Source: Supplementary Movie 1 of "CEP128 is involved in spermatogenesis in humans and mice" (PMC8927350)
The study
The authors examine a CEP128 missense variant (p.R222Q) carried by two brothers being investigated for infertility. They made Cep128 knock-out mice and knock-in mice carrying the equivalent variant by CRISPR-Cas9, and compare their sperm with those of wild-type mice, including by computer-assisted sperm analysis.

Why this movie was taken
It is the wild-type recording in a set of four; the others show homozygous knock-out, homozygous knock-in and heterozygous knock-in sperm. Sperm from the epididymis of wild-type mice were loaded onto a chamber slide and filmed under a phase-contrast microscope (n = 3 mice for this condition). There is a single grey-scale panel with no fluorescent marker; contrast comes from the optics alone. A mouse spermatozoon has a head, a neck and a tail (flagellum). The file has 128 frames; the frame interval and total duration are not stated, and no clock or scale bar is visible in the first and last frames.

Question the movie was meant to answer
How many sperm are in the field, what do they look like, and whether and how do they move?

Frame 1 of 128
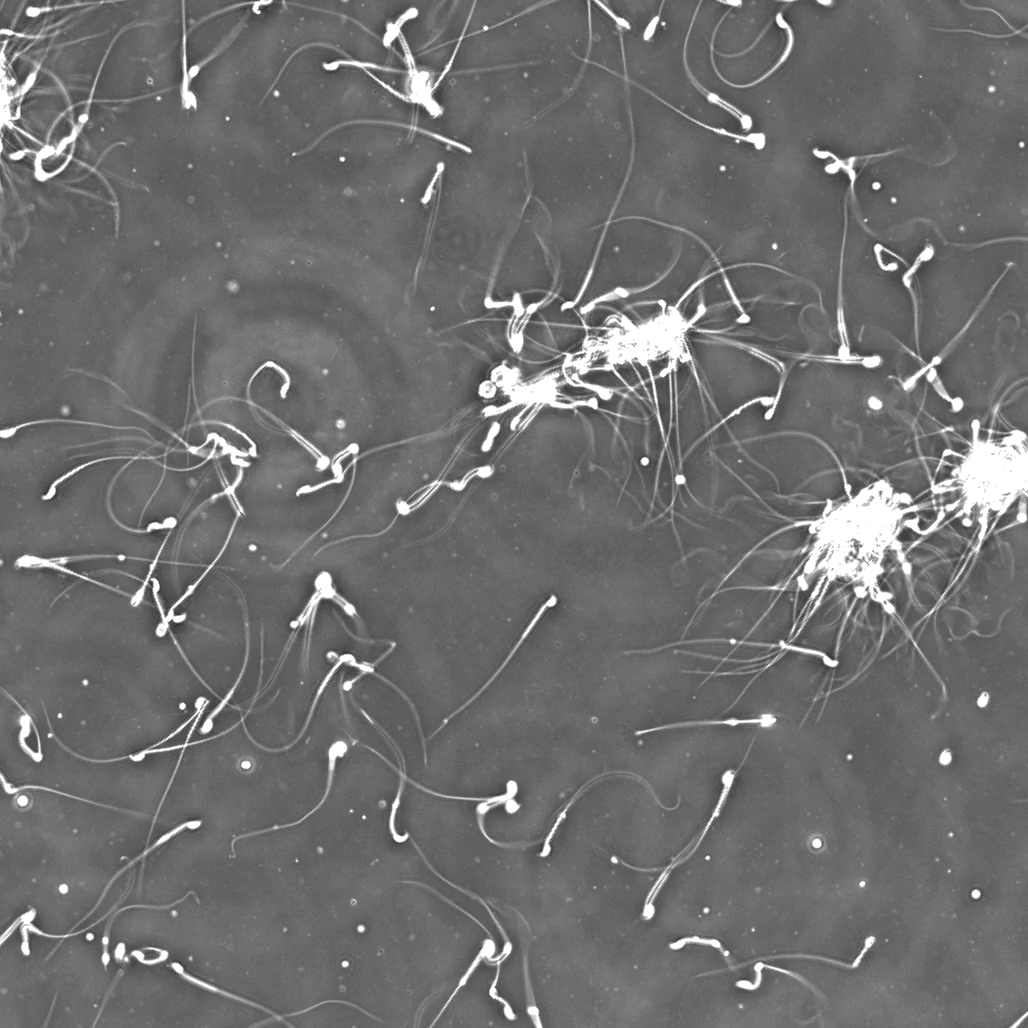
These are mature sperm from a wild-type mouse epididymis, each built to carry a compact nucleus on a single flagellum. The neck couples head to tail, the midpiece carries a sheath of mitochondria, and the long principal piece tapers beyond it. In mammalian sperm generally, dynein motors slide the microtubule doublets of the axoneme against one another, and regulated sliding becomes a travelling bend that pushes the cell forward. CEP128 is known from other cells as a protein of the mother centriole's subdistal appendages. Because a centriole templates the axoneme while the spermatid forms, losing CEP128 could disturb tail assembly or beating. This recording sets the normal baseline for number, form and movement.

The population is dense: dozens of separate sperm surround several clusters, where heads pack together and flagella radiate outward. Most separate cells that can be traced have a head, a thicker midpiece and a long, thin tail, so assembly looks largely complete. Tails range from nearly straight to deeply curved, and a few cells are sharply folded, perhaps bent at the midpiece or caught mid-beat. The faint tails around clusters may be beating or simply out of focus. One frame cannot establish motility; the following frames must show which cells beat, and which actually progress.

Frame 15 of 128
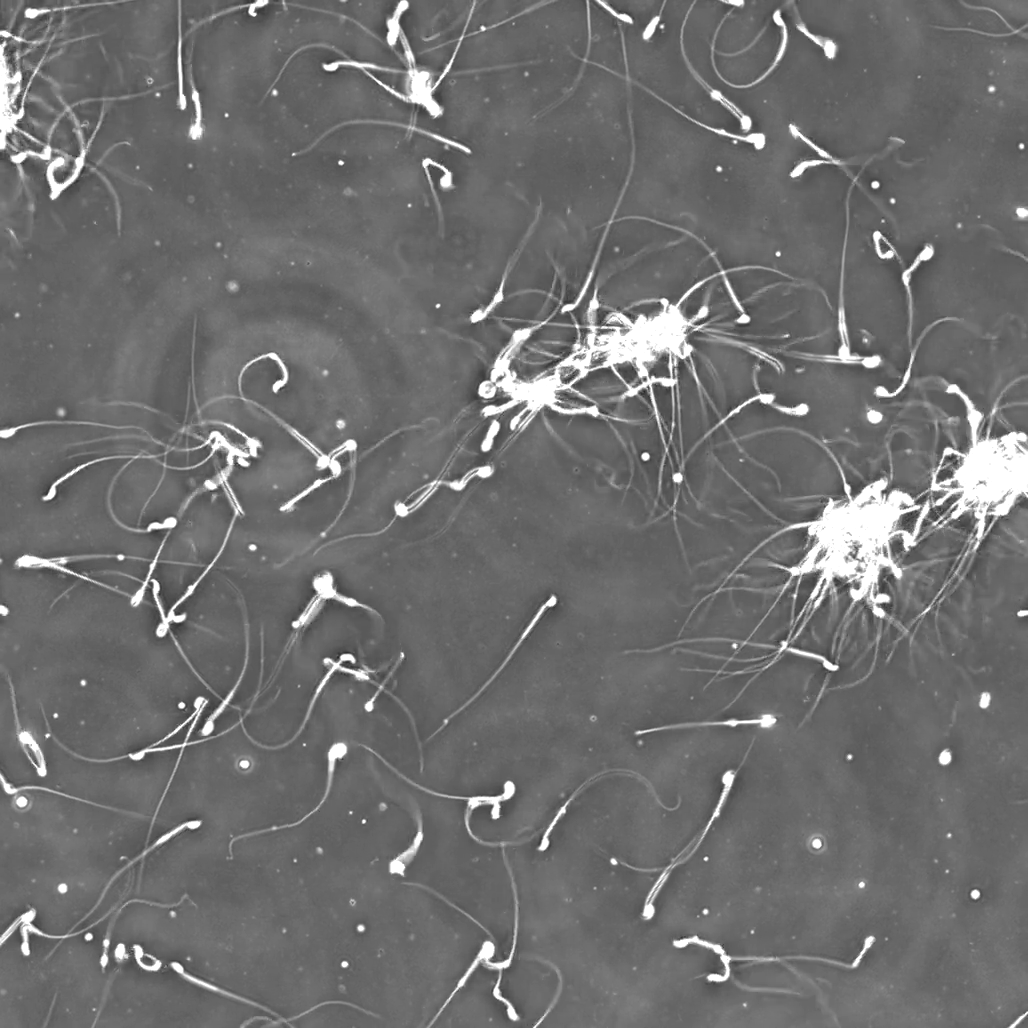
Much of this wild-type population is already swimming, not merely beating. Low in the field, a sperm throws its head to one side at about frames 7 and 15 and to the other in between, so one beat takes about eight frames. Its midpiece base moves forward with it, by about two head lengths, which is real travel and fits dynein-driven bends running along a free tail. Near the upper right, another sperm swims in over the field edge, and two crossed sperm below it advance together by about two head lengths.

Beside the right-hand clusters, two crossed sperm part: one heads into the gap, while the other brings its head to the edge of a cluster, so clusters can gain members. In the upper part of the field, a sperm is folded back on itself at the end of its midpiece. Its head arm swings out to an open hook, but the fold itself stays, so this one is not a phase of the beat.

The cluster cores stay put although tails around them beat. Many separate straight or curved sperm do not move and may be immotile or stuck. Without a frame interval, beat frequency and speed cannot be given in real units.

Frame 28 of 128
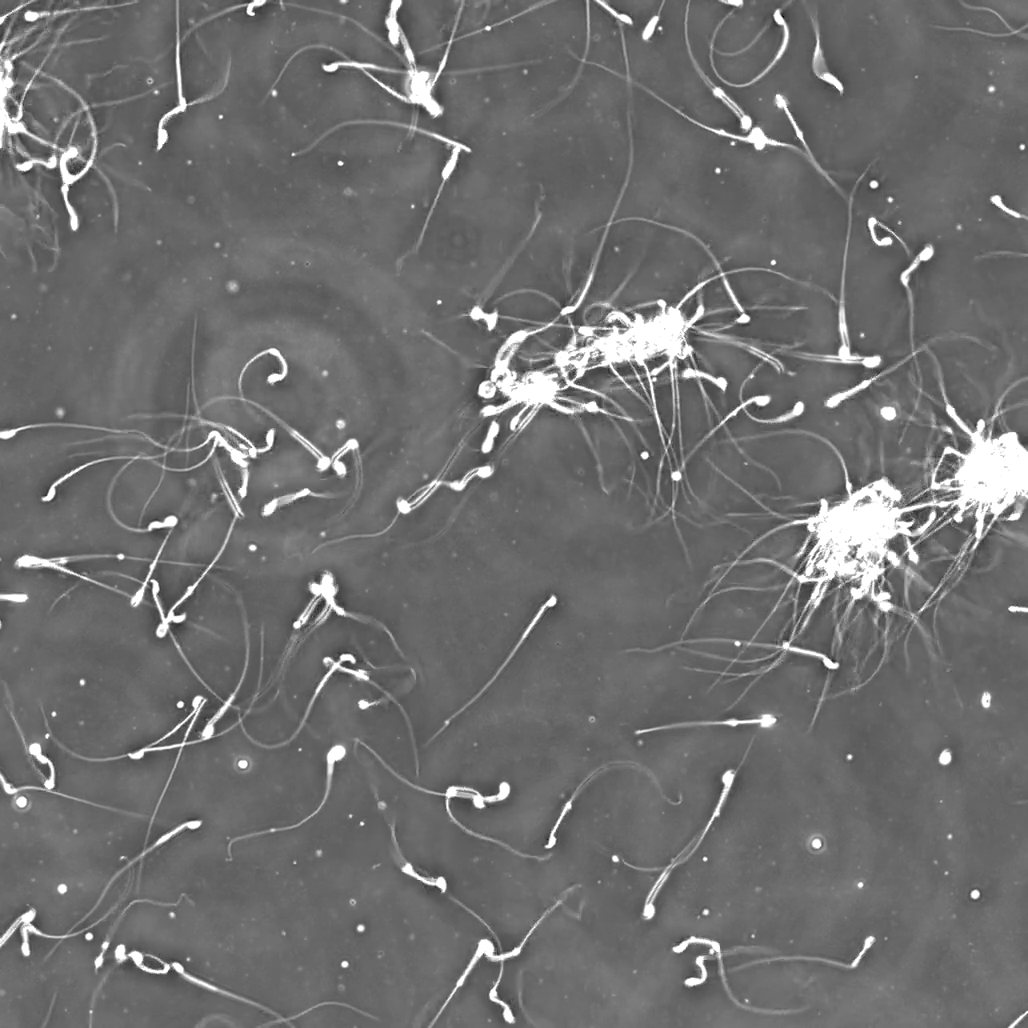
The motile sperm keep progressing, each advancing roughly one to three head lengths in about one and a half beats. The low sperm swings its head to one side and the other while its midpiece base also moves forward, so the swing is the lateral part of swimming and not a sign of a held tail. Such reversals fit dynein activity switching between opposite sides of the axoneme. The sperm in the gap beside the right-hand clusters travels about three head lengths toward the central cluster. Of the two sperm that had crossed near the upper right, one runs up against the heads of two stationary cells. At the edge of the upper-left cluster, a new head and midpiece emerge and point outward, so this cell appears to be leaving the cluster.

The upper folded sperm only looks straight now: its head arm lies along its tail, with the fold still leading. It too has edged forward, tip of the fold first. Another folded cell near the left edge does the same, so a fold does not abolish beating. Several straight sperm and one hooked tail on the left barely change.

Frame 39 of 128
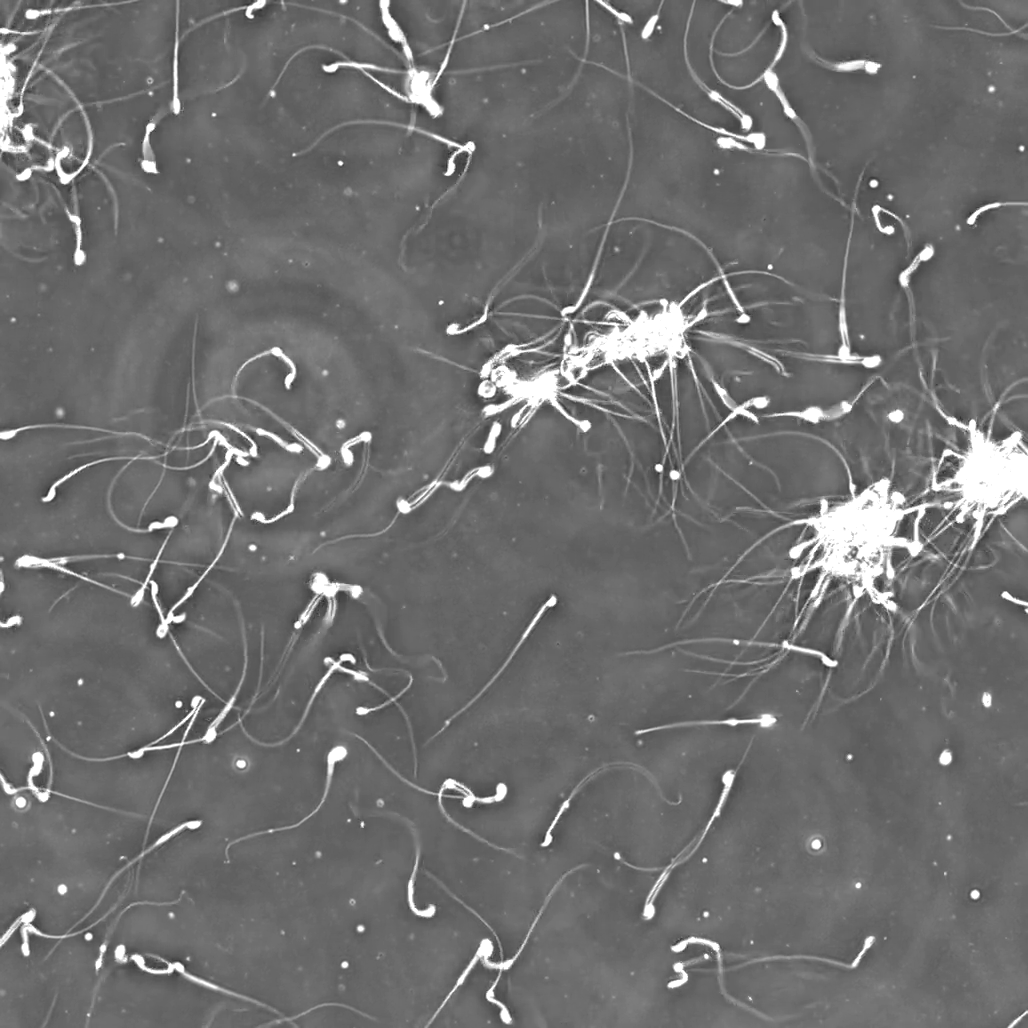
The motile sperm go on advancing while their bends alternate, and their paths now begin to meet. In the gap before the right-hand clusters, the swimming sperm curls, straightens and curls again on its way in, until its head meets that of another cell; a third swims toward them from the central cluster, covering almost three head lengths. Low in the field, a sperm hooks, opens and hooks again while head and midpiece both move on. The upper-right cell swings its head down and sideways in turn but also gains ground. The cell that had run against two stationary heads slips past them, so that contact was brief and did not hold it.

Heads and midpieces sweep widely, the wide yaw expected when a bend forms near the neck of a freely swimming sperm. Repeated cycles imply sustained dynein switching and ATP supply.

On the left, a sperm leaves a small group of tangled cells head-first, and the hooked one nearby opens slightly, so it is weakly motile. Several straight cells keep both shape and place, and could be dead, quiescent or stuck. The central and right-hand cluster cores stay where they were.

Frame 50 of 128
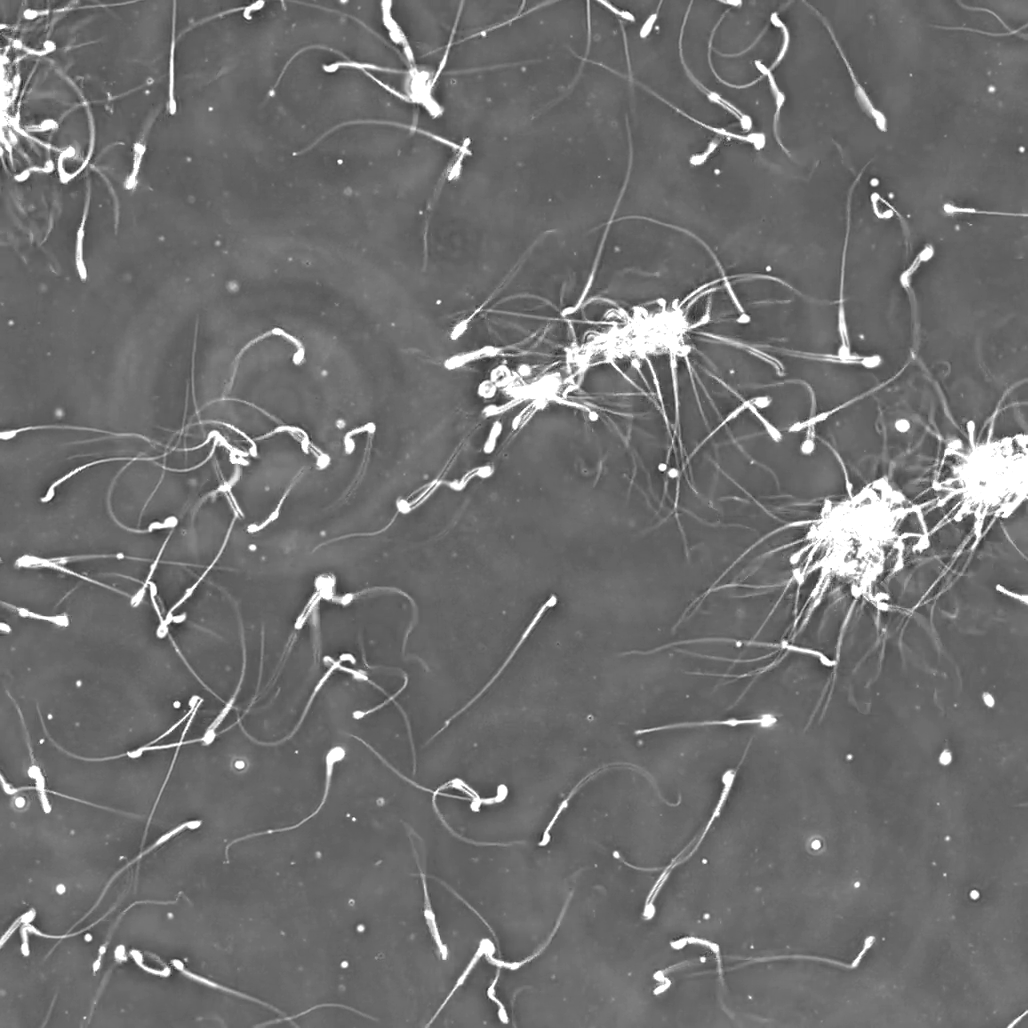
The motile wild-type sperm continue to swim head-first, their bends reversing about once every half-beat. The upper-right sperm swings its head from sideways to down, hooks and opens, and its whole path has carried it away from the field edge. The low sperm straightens, hooks and re-straightens while gaining between two and three head lengths. The sperm that slipped past the two stationary heads now swims clear of them. This fits continued dynein switching with adequate ATP and no lasting attachment.

Beside the right-hand clusters, two sperm coming from opposite sides cross and draw apart at their heads. At the near end of the central cluster, two sperm lying side by side with their heads together slide out past the cluster as a unit, while a single sperm beside them extends its midpiece. The pair moves although the cluster core does not, so cells can leave its edge. In other mouse sperm preparations, cells loosely attached in twos and threes have been seen to swim together (PMC4354980).

The hooked sperm on the left unfurls and begins to move outward. Several isolated straight cells remain fixed, so motile and apparently immotile sperm coexist.

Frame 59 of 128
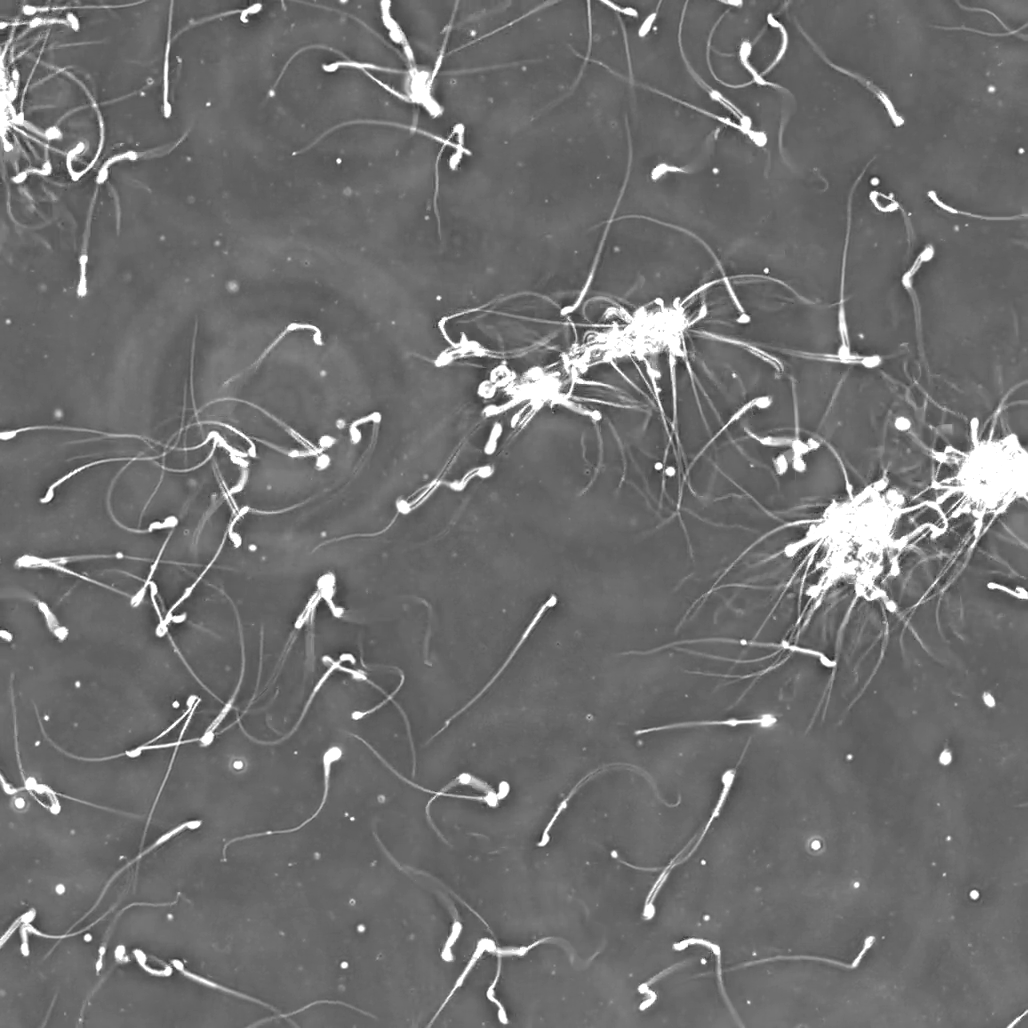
Motile sperm keep progressing through large alternating bends. The one leading away from the two stationary heads, now above the central cluster, swims on by about two head lengths. The upper-right cell swings its head up and back down, then reaches outward with its tail curving behind it, the extended phase of a stroke that also carries it forward. The low sperm reaches a group of stationary cells and its head stops gaining ground there.

In the gap before the right-hand clusters, one sperm curls back into a loop, and three heads end crowded together. Such contacts could help heads stick and seed clusters, though lasting adhesion is not shown. At the near end of the central cluster, a single sperm folds into a hook and its head comes against the pair that left the cluster together.

Near the right edge, a sperm that had been straight curves just behind its head, holds that curve, and keeps moving inward with its tail following. So neither a straight nor a stiff-looking posture marks a cell as immotile. Other straight cells, including several in the lower half, remain fixed.

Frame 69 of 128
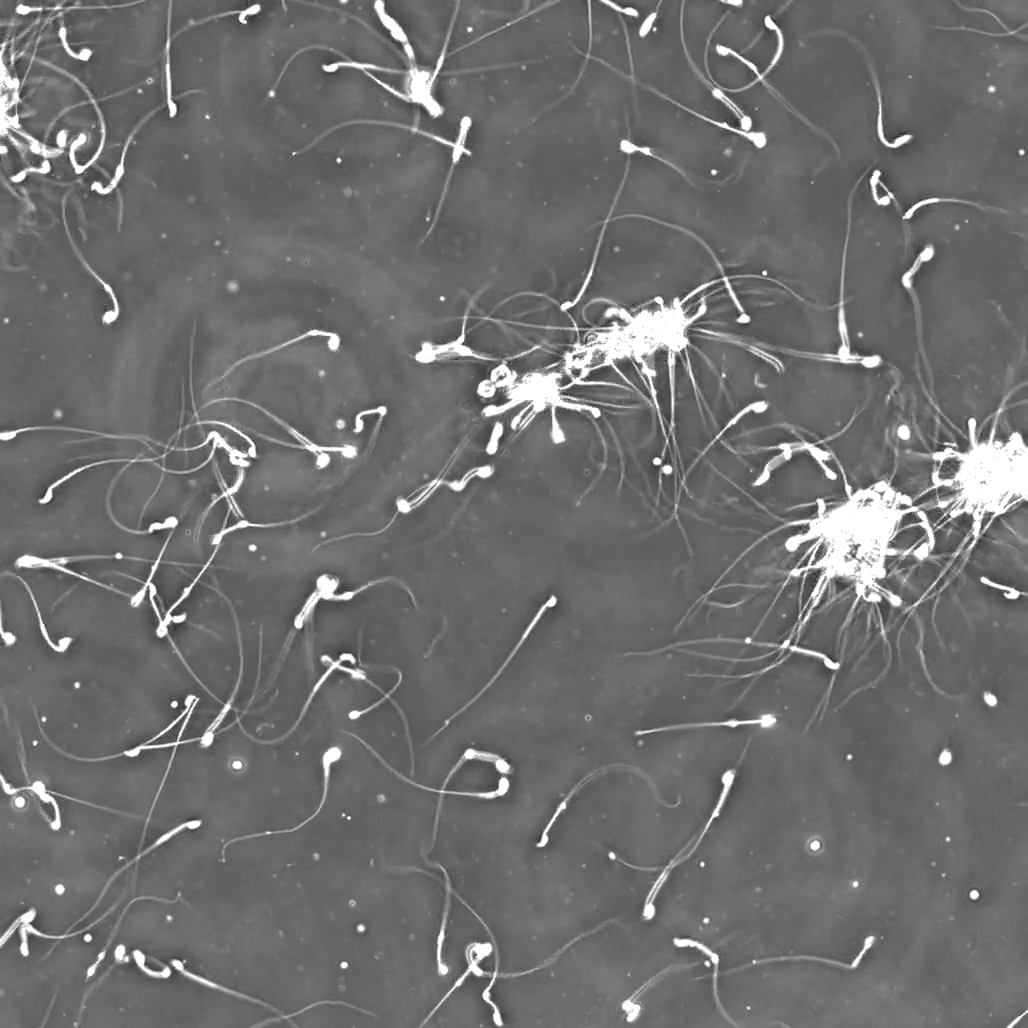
Motile sperm keep reversing their bends as they travel. Above the central cluster, a sperm swings its head from side to side and advances about two head lengths. The one that emerged from the upper-left cluster moves away from it by more than two head lengths, its midpiece base advancing too, which is travel of the cell and not only a reach of the head.

In the gap before the right-hand clusters, the crowded heads separate and two sperm splay apart, so that contact was transient and did not seed a clump. The curve behind the head of the right-edge sperm reverses, as expected if dynein sliding switches sides of the axoneme, and that cell also keeps moving inward. The folded sperm beside the small upper group looks straighter, but its head arm has only swung down along the tail: two parallel limbs show that the fold at the end of its midpiece persists. Lower in the field, a sperm lying against a stationary neighbour arches into a loop. Several straight cells in the lower half remain fixed.

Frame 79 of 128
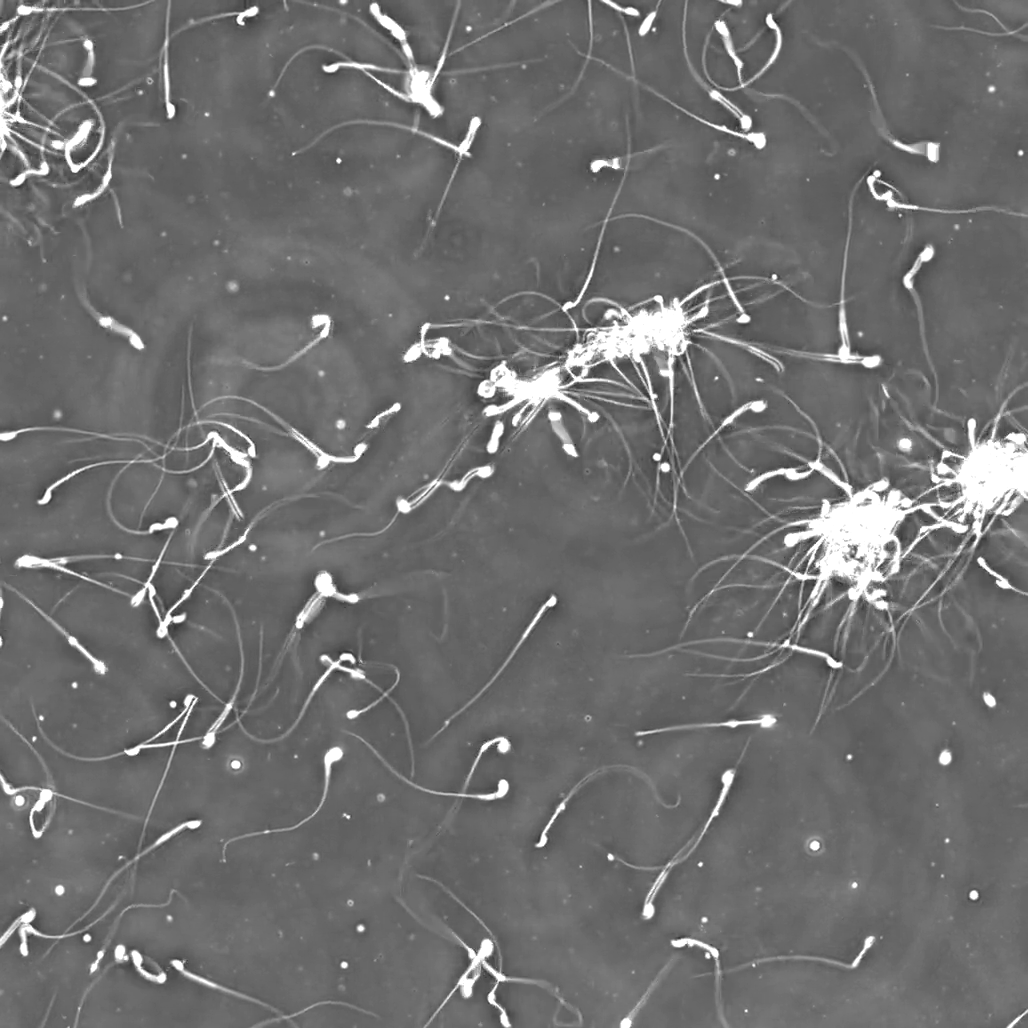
The motile sperm keep swimming head-first, at roughly one head length per beat. The one above the central cluster moves outward by about two head lengths while its trailing tail bends first one way and then the other. The sperm outside the upper-left cluster also swings its head and ends more than two head lengths farther out, with the visible tail drawn along. A sperm near the left edge does likewise. Alternating bends with steady net movement of head, midpiece and tail are what axonemal propulsion should produce.

Other sperm beat hard with less travel. Beneath the near end of the central cluster, a sperm that is working its way out hooks and extends again, its head smeared within single frames, so some strokes are fast relative to the exposure. In the gap before the right-hand clusters, two sperm cross again. Lower in the field, a loop opens to show two cells, one of them swimming up and away from the still head of its neighbour. Isolated straight cells stay fixed, probably immotile or stuck.

